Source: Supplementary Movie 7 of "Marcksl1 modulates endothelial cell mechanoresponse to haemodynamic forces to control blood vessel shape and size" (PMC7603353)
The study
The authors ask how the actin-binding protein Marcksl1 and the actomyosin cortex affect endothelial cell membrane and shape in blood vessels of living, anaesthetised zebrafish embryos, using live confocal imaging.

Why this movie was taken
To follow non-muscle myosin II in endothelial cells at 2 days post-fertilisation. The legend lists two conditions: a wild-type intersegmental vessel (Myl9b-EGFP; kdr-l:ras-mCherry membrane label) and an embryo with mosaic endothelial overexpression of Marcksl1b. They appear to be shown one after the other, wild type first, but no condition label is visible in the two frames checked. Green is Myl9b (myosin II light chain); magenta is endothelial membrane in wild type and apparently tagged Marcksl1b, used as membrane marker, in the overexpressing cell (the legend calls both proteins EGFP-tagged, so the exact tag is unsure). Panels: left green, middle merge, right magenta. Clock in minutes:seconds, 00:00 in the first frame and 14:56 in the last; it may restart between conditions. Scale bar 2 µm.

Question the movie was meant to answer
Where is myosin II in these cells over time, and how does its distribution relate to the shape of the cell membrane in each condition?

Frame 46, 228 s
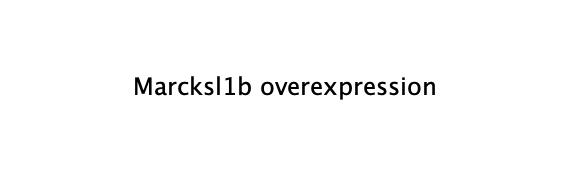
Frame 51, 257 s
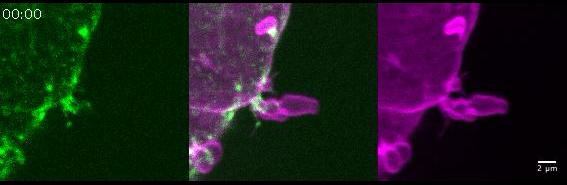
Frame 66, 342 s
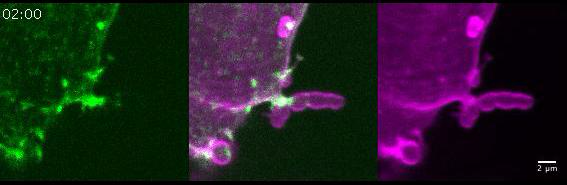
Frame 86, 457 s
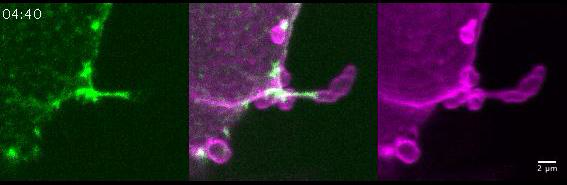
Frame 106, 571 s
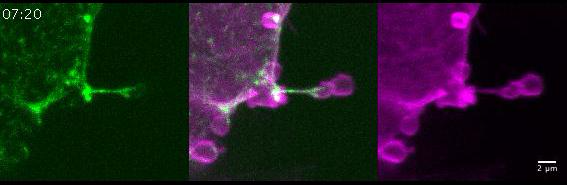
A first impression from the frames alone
Myosin enters a long bleb as a front moving out from its root, not all around its membrane. Seen: Myl9b is a root cluster at 02:00, a short sleeve by 02:16-02:24, a line of about 4 µm at 04:40, and reaches the neck of the terminal bulb by 05:36-05:52. The tube collapses to a thin stalk over the same stretch. Known: in well-studied cultured-cell blebs, actin and myosin usually reassemble around much of the bleb membrane before retraction. A root-to-tip order over minutes is a different geometry. Inference: the cortex may be nucleated at the root and grow or flow outward, or the narrowing tube may bring myosin close enough to the wall to assemble. The newer bleb repeats the root-first start by 14:56, so this is unlikely to be a single accident.

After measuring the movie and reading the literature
Myosin edge creeps outward while patches move inward
In one long membrane bleb on a zebrafish blood vessel cell, the motor protein myosin spreads slowly from the base outwards, yet the four patches that could be followed formed further out and travelled back toward the base; actin patches moved the same way in one bleb from another movie.

What could not be tested comes first. Myl9b in Marcksl1 blebs appears in one movie only, actin and myosin are never imaged together here, and nothing was perturbed. The mechanism is therefore inferred.

Cells that overexpress Marcksl1b push long, hollow blebs out of the vessel wall. The first reader saw myosin II enter one such bleb as a front leaving its root. As a net description that is right. With up to 18 px of drift removed, the sleeve edge goes from 1.3 to about 5.8 µm from the cell edge between 96 and 448 s, with some back-steps, while the distal wall stays near background in green until about 500 s. The tip lengthens almost as fast, so the myosin-free part shrinks only from about 38 to 28 px.

The two proposed mechanisms fare less well. Myosin arrives before the tube narrows at 11 of 11 positions along this bleb, by 64-128 s near the root but only 24-48 s further out; at 29-35 px the width is still 94-96%. Narrowing is thus not the trigger near the root. Nor is outward flow visible. Four of four patches that could be followed appear ahead of the dense sleeve, travel inward at 0.05-0.06 µm/s, brighten and merge. The shift correlation is 0.64 at -3.5 px per frame, against at most 0.29 in 200 shuffled orders, and the direction survives without drift correction.

Movie 6 gives one repeat with Lifeact: bleb A has an actin-rich base, an actin-poor bulb and inward streaks at about 0.07 µm/s, correlation 0.76-0.79 against 0.31. So 2 of 3 blebs examined show inward patches. The third, a later Myl9b bleb, starts root-first but shows none. No regular period was established. Membrane label also drifts inward in both movies, and tip length co-varies with the patches, so a moving shape wave or secondary blebs being drawn in remains a real rival.

At the end the bulb shrinks, green surrounds the remainder, and it collapses, as the legend says.

The paper already reports Myl9b gathering at the base before expanding around the bleb, and Fig. 6c plots it for small blebs. Inward patches are not described in what was read. The nearest opened work, on confined melanoma cells, shows actomyosin flowing to a myosin-rich bleb neck and long necks after cofilin loss. What is left is modest: inward patches ahead of a net outward myosin sleeve, in one endothelial bleb in vivo, with inward actin in one more.

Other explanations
(a) Outward growth or flow of cortex from the root (first reader, option 1). For: the net edge moves outward. Against: 4 of 4 followed patches move inward, with or without drift correction. Slow outward growth of the dense, saturated sleeve is not excluded, because its interior cannot be followed. About 0.1 as the main mechanism.
(b) Narrowing concentrates or permits myosin (option 2). Against: arrival first at 11 of 11 positions, and a 4-6 fold rise at 94-96% width (29-35 px). For: at 38-44 px the gap is only 24-48 s and width is already 73-89%. About 0.07.
(c) Travelling shape wave: wall bulges, or secondary blebs inflating at the tip and being drawn in, carry the labels. For: inward texture of membrane label (-3 px/frame, r 0.63) and width (-3.5, r 0.68) in Movie 7; Marcksl1b streaks -2.5 to -3 px/frame, r 0.55-0.60, and tip length leading or lagging Lifeact (|r| about 0.5) in Movie 6. Against: Myl9b patches brighten several-fold while membrane texture varies by about 6% of its mean. About 0.2.
(d) Drift, aliasing, focus or bleed-through. Drift is removed; an aliased outward motion would need about +10 px per frame, against one smoothly brightening patch at a time; distal membrane is bright magenta without green. Whether frames are single planes or projections is not stated for this movie, so focus is not fully excluded. Under 0.05.

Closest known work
Nearest opened: PMC8253594: confined melanoma leader blebs; cortical actin and myosin minifilaments flow to a myosin-rich neck; ADF/cofilin loss gives long myosin-decorated necks and non-retracting blebs. Same: inward flow and elongated myosin neck. Differs: large leader bleb of a confined cultured cell. LEFT AS NEW: discrete inward patches ahead of a net outward sleeve in an endothelial side bleb in vivo (1 Myl9b bleb; inward actin in 1 Lifeact bleb).
PMC7603353 (source, opened): base-first myosin then envelopment and retraction; inward patches not described in passages read.
PMC4328143 (opened): zebrafish stable-bleb cells, retrograde cortical flow; whole-cell polarity.
PMC9337749 (opened): review; cortex reforms under the bleb membrane and contracts.
PMC4632591 (opened): retraction model in which the new cortex is placed under the bleb membrane.
Opening only, not opened: PMC11378911 (excitable Rho and myosin in cell retractions), PMC13578904 (cyclic actin in membrane nanotubes), PMC12849310 (myosin flow in detached Dictyostelium), PMC7588466 (actomyosin backflow in zebrafish germ cells).

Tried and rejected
Uncorrected kymograph: distorted by drift. Fixed-threshold front: noisy, replaced by a ratio front. Regular period: not established; Movie 7 patch births at about 48, 72, 112 and 144 s but autocorrelation only 0.33 at lag 4; Movie 6 autocorrelation is below or at its shuffle threshold at all four positions. Coupling of patch to local width: same-time correlation between about -0.06 and -0.23, +0.47 at 16 s later, so patches do not coincide with local narrowing in a simple way. Myl9b to membrane-texture correlation is weak, 0.15-0.24. Patch strength versus tip position 0.51, edge 0.04: some link to tip movement. Inward patches in the later Movie 7 bleb: not seen. An undirected idea of a front advancing independently of the tip was rejected: tip and front move out together.

